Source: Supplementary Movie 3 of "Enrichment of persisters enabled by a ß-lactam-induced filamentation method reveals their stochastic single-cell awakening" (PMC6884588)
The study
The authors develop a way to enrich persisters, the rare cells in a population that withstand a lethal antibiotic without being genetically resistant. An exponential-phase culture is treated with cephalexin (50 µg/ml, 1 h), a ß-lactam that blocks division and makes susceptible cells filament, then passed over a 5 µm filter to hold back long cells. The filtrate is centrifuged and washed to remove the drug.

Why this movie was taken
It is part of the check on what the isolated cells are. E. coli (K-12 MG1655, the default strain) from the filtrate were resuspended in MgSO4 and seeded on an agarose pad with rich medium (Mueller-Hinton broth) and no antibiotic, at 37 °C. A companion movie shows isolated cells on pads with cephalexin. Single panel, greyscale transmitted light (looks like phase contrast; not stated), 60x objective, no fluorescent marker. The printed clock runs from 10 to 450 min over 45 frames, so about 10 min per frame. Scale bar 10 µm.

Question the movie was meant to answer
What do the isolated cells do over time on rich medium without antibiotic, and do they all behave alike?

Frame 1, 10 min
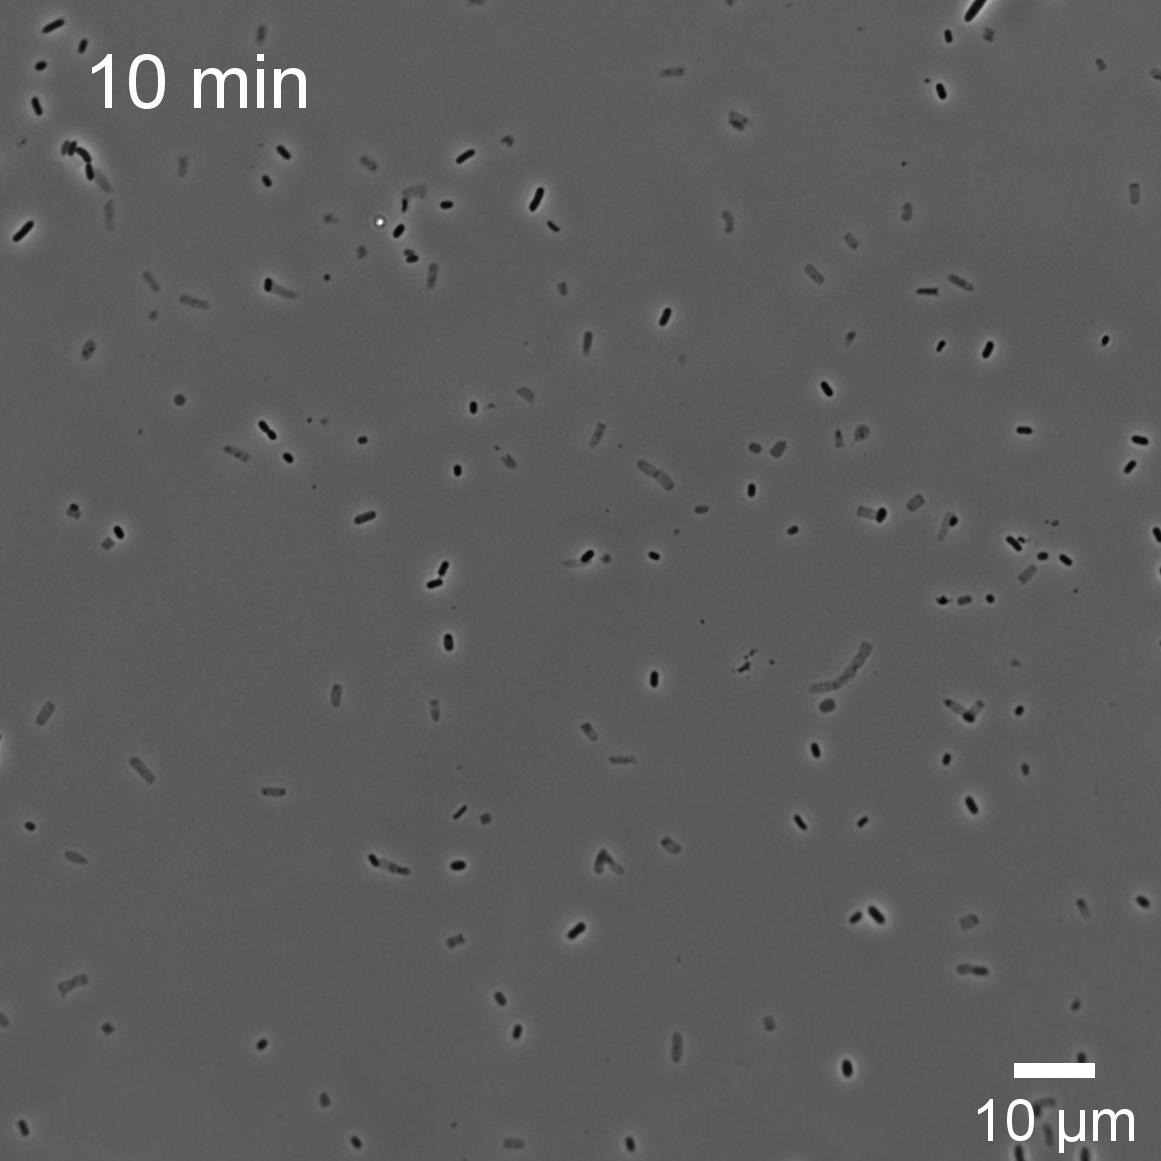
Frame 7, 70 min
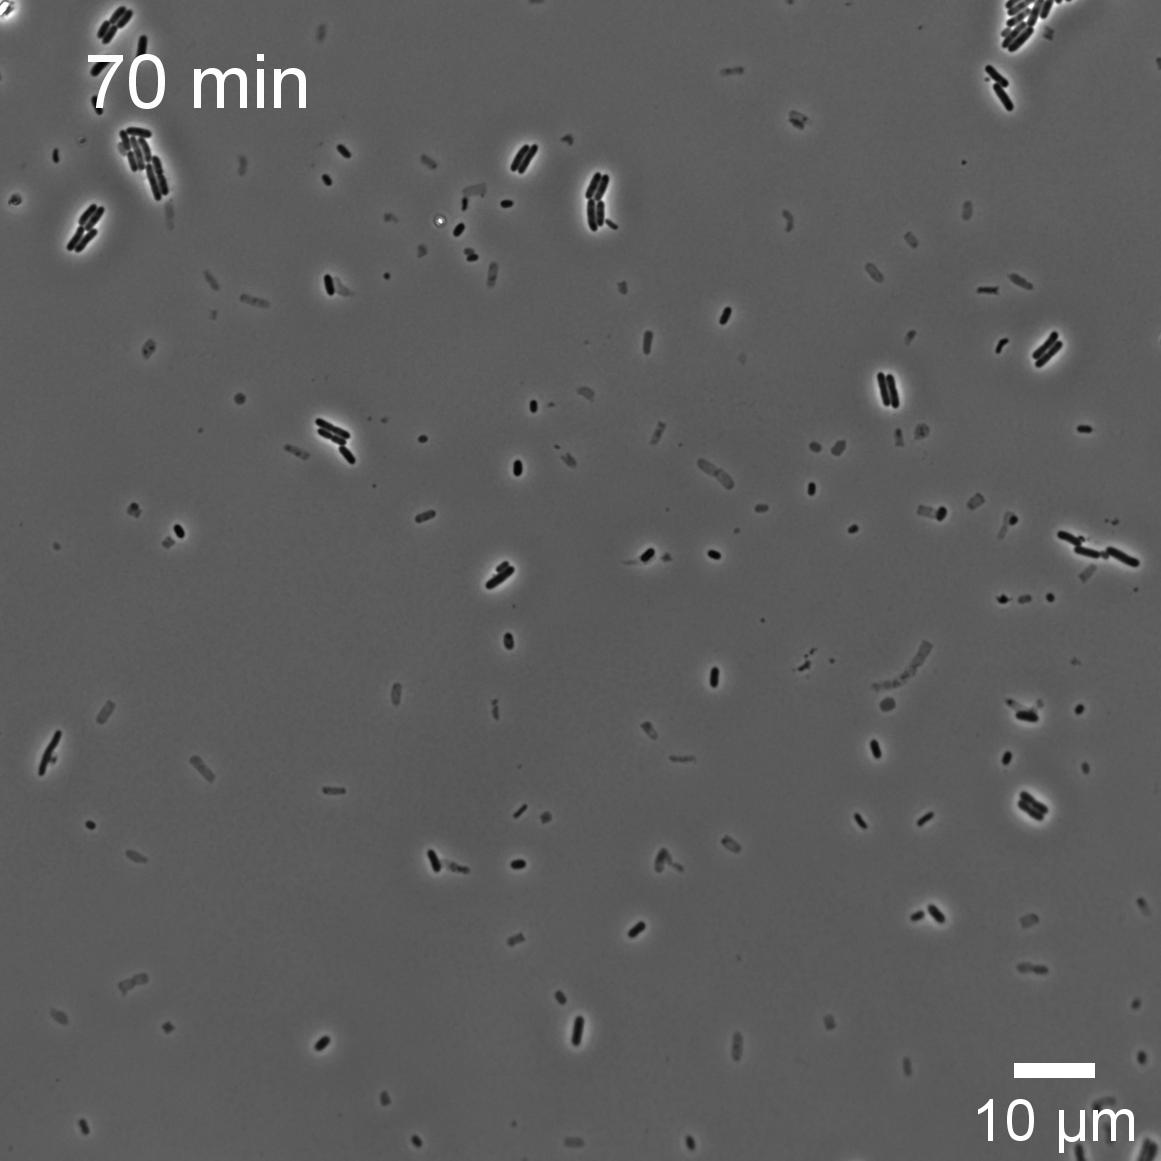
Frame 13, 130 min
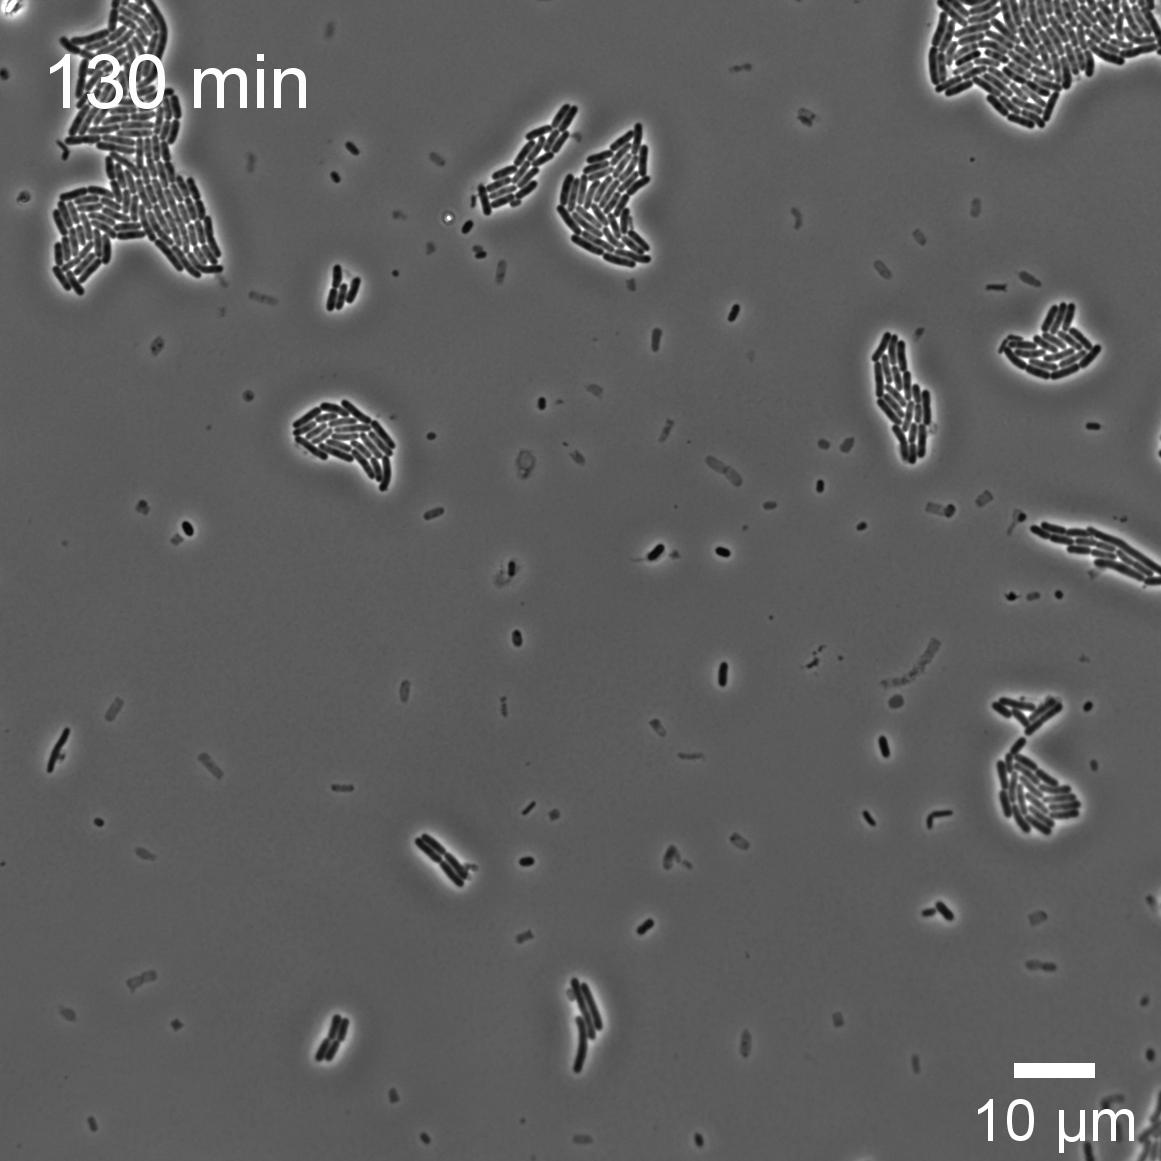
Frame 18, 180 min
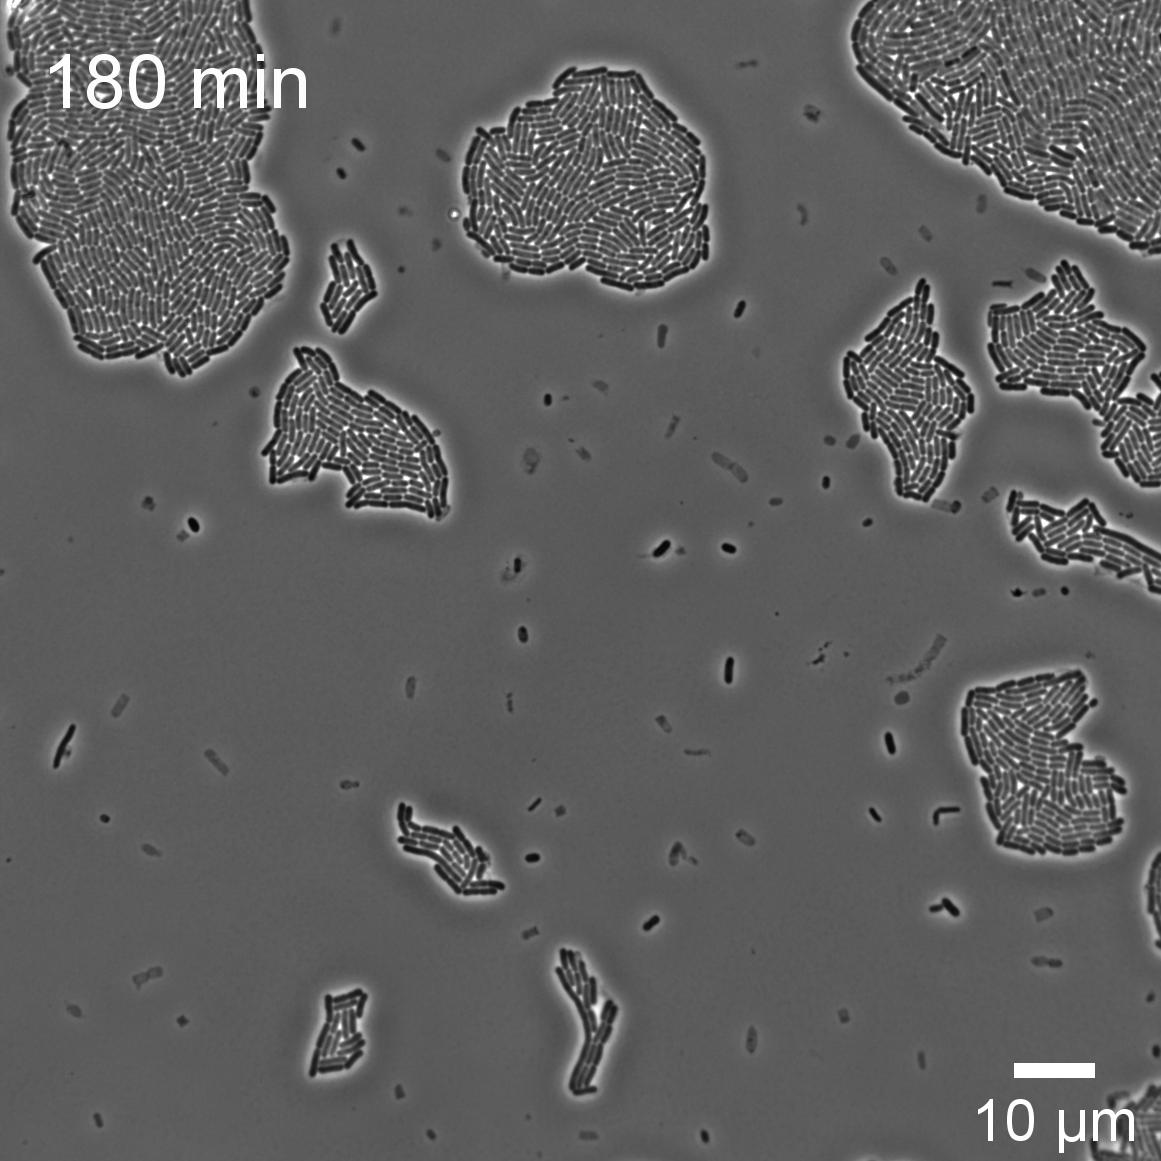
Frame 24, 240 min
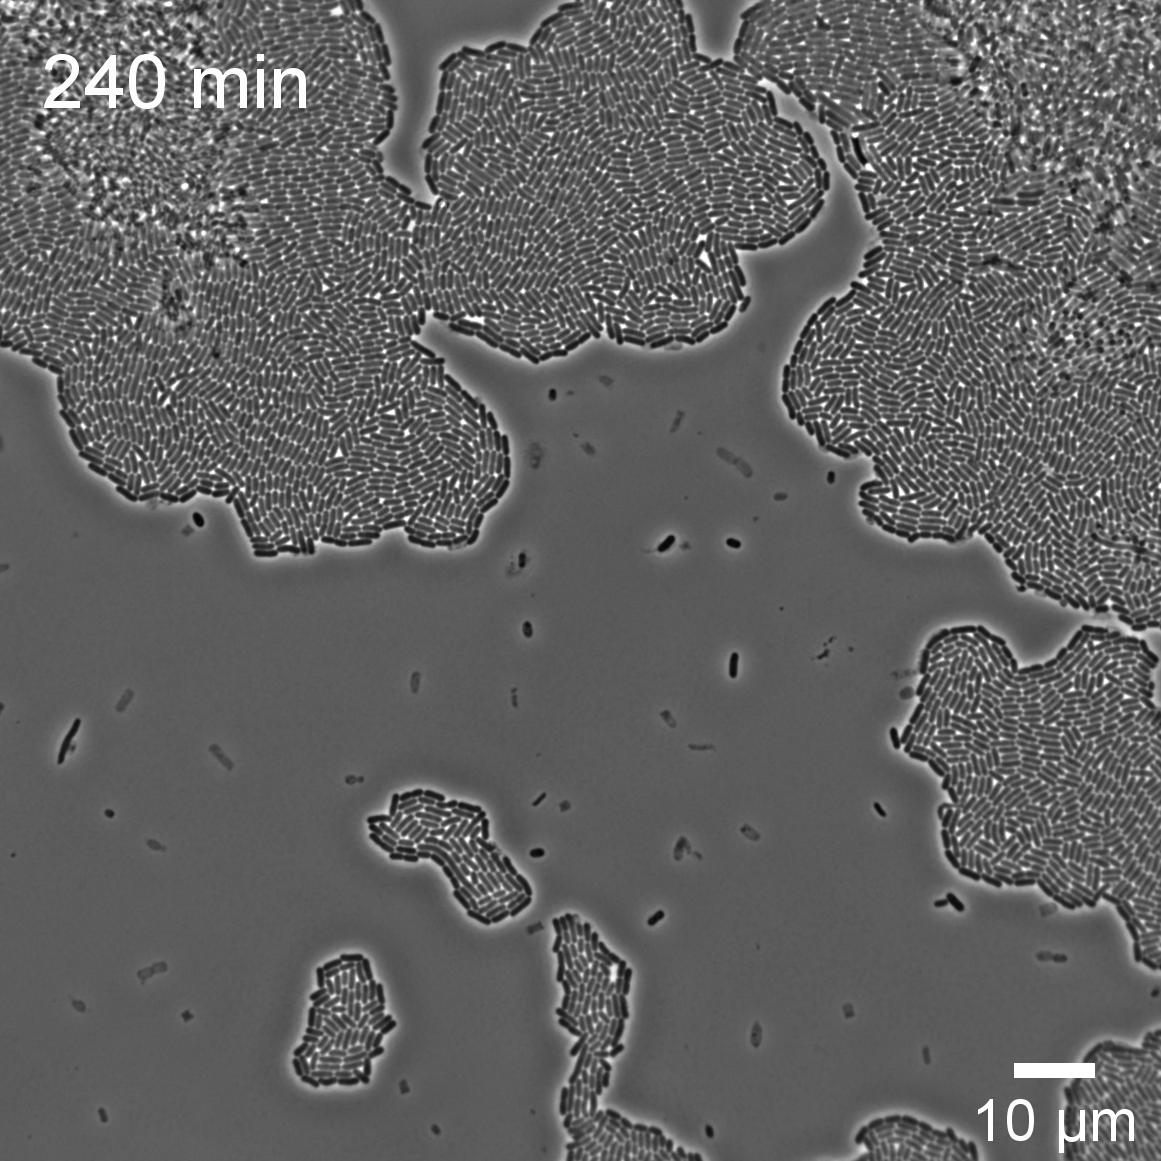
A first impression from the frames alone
Several undivided elongators stop within the same window, while nearby colonies still grow fast. According to the notes, these rods reach 1.3–1.7 times their starting length and mostly stop between 140 and 180 min. They sit apart and presumably woke independently, yet they stop in the same window. At that time the colonies still double in area about every 26 min, so gross starvation is unlikely. Inference: either a fixed internal limit is reached (failed septation, a checkpoint, residual PBP3 damage, unreplicated DNA), or the rods are unusually sensitive to the early pad-wide change that begins easing colony growth. These two causes predict different stop rules: a fixed amount of growth per cell, or a shared clock time.

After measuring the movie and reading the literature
Weakly growing survivors stop as neighbouring colonies slow
In one field of antibiotic survivors, five of six lone cells that were lengthening slowly without forming colonies stopped between about 135 and 150 minutes, close to when all seven measurable colonies had slowed by roughly a quarter to a half, which points to a shared change on the pad although its cause was not tested.

What could not be tested comes first. There is one drug-free pad and one field; both companion movies contain cephalexin, and there was no perfusion, staggered plating or oxygen readout. The cause of the stop is therefore inferred.

The observation holds. Of 27 dense cells followed to at least 190 min, six lengthened without founding a colony, 21 did not, and none grew appreciably after about 150 min. Five of the six stop at 135-150 min; the sixth, #54, goes on to 165-175 min. One of the five, #66, is bent at a right angle and may be two joined cells. A seventh, very weak elongator agrees but is too poorly separated from its neighbour to count. Non-growing cells and ghosts exclude focus and segmentation as the source. Another 48 objects could not be followed, so this is not a full census of the field.

The first reader asked whether cells stop after a set amount of growth or at a shared time. A set added length is disfavoured: cells added 0.28 to 2.0 µm, with a coefficient of variation of 0.70 against 0.09 for clock time. But if #66 is left out, fold growth (0.12) is nearly as uniform as clock time (0.10), so an internal limit is not excluded.

The premise that colonies grew on unchanged is wrong. Seven of seven are slower at 140-170 min than at 110-130 min, and colonies of the same size grow at 1.55-1.96 /h early but 1.05-1.38 /h late. Colony size is thus not the reason. Yet the slowing is not one sharp event: fitted breaks run from 105 to 140 min, two of six well before the rods stop.

I think a shared change is the best reading, about 65%. Oxygen loss under the coverslip could fit for a sealed pad of 0.5-1 mm but not for a 2 mm one; nutrient, acid or temperature changes would look alike. A timer started by drug removal also cannot be told from pad time. In Movie 1, filament growth ends at a similar time, but under lethal drug.

The paper shows this field at three times in Fig. 2c without marking these rods and reports neither the stop nor the slowing. The fate is known: 'failed persisters' grow, do not divide and stop (PMC10090945). What remains new is the near-common stop in five of six cells as colonies slow. It is a modest caution about crowded pads, not a mechanism.

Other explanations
(a) Internal limit per cell (failed septation, PBP3 damage, DNA). For: none of six founded a colony; fold growth is as tight as clock time once #66 is dropped; growing-then-failing persisters are published. Against: added length spans 0.28-2.0 µm and fold growth 1.17-1.6 in the five (2.3 with #66), while break times of five agree to about 12 min. About 17% as the main cause of the stop time. Damage as the reason for slow growth is compatible with the best reading and untested.
(b) Internal timer from drug removal or plating: all cells were plated together, so this cannot be separated from pad time. It does not account for size-matched colony slowing. About 10%.
(c) Coincidence of few cells: about 7%; post hoc p 0.003-0.02, six cells, one field.
(d) Focus, segmentation or uneven frame interval: about 1%; 21 dense non-growers do not follow, ghosts show no step, and an interval change would scale growth, not take it to zero.

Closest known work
PMC10090945 (opened), nearest: after ampicillin, E. coli persisters on agarose include 'failed persisters' (about 2%) that grow, do not complete division, form no colony and cease growth. Same: the fate itself. Differs: stationary cells and ampicillin; often loss of membrane integrity, while our rods stay dark. Left as new: the near-common stop time in 5 of 6 cells and its overlap with colony slowing; neither appears in the passages I read (not the whole paper).
PMC8858994 (passages): E. coli from stationary phase regrows heterogeneously on LB pads; cites rapid oxygen depletion in unshaken cultures. No common stop of slow elongators in the passages read.
PMC5738893 (passages): persister and VBNC cells after ampicillin in a perfused device; no common stop in the passages read.
PMC3640066 (abstract opening only): glucose-lactose shift, most single cells arrest while some keep growing. PMC9431495 (abstract opening only): a transition phase in rich medium. Both unopened leads.
Searches for oxygen or nutrient limits on pads gave no direct match, within ten searches of an open subset.

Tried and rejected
Withdrawn from my first version: colony breaks of 122-138 min, because the search was limited to 100-160 min; the wide search gives 105-140. The Wilcoxon p=0.03 included colony 62 inflated by a merge and small-size halo effects in 79; I now rely on 7 of 7 medians and the size-matched test, with its overlap stated. The first size-matched pool contained four misassigned edge readings (key 5) and one merge-disturbed reading of 78; both removed. #72 was wrongly used as a flat control; #68 jumps by merging with a neighbour. Faint objects 6, 18, 22, 36 are ghosts or debris by eye; #6 passes the 5% length cut but is not dense. #24 grows into the colony region by 110 min. An early colony mask failed after 130 min and was replaced. Distance to the nearest colony does not order stop times.

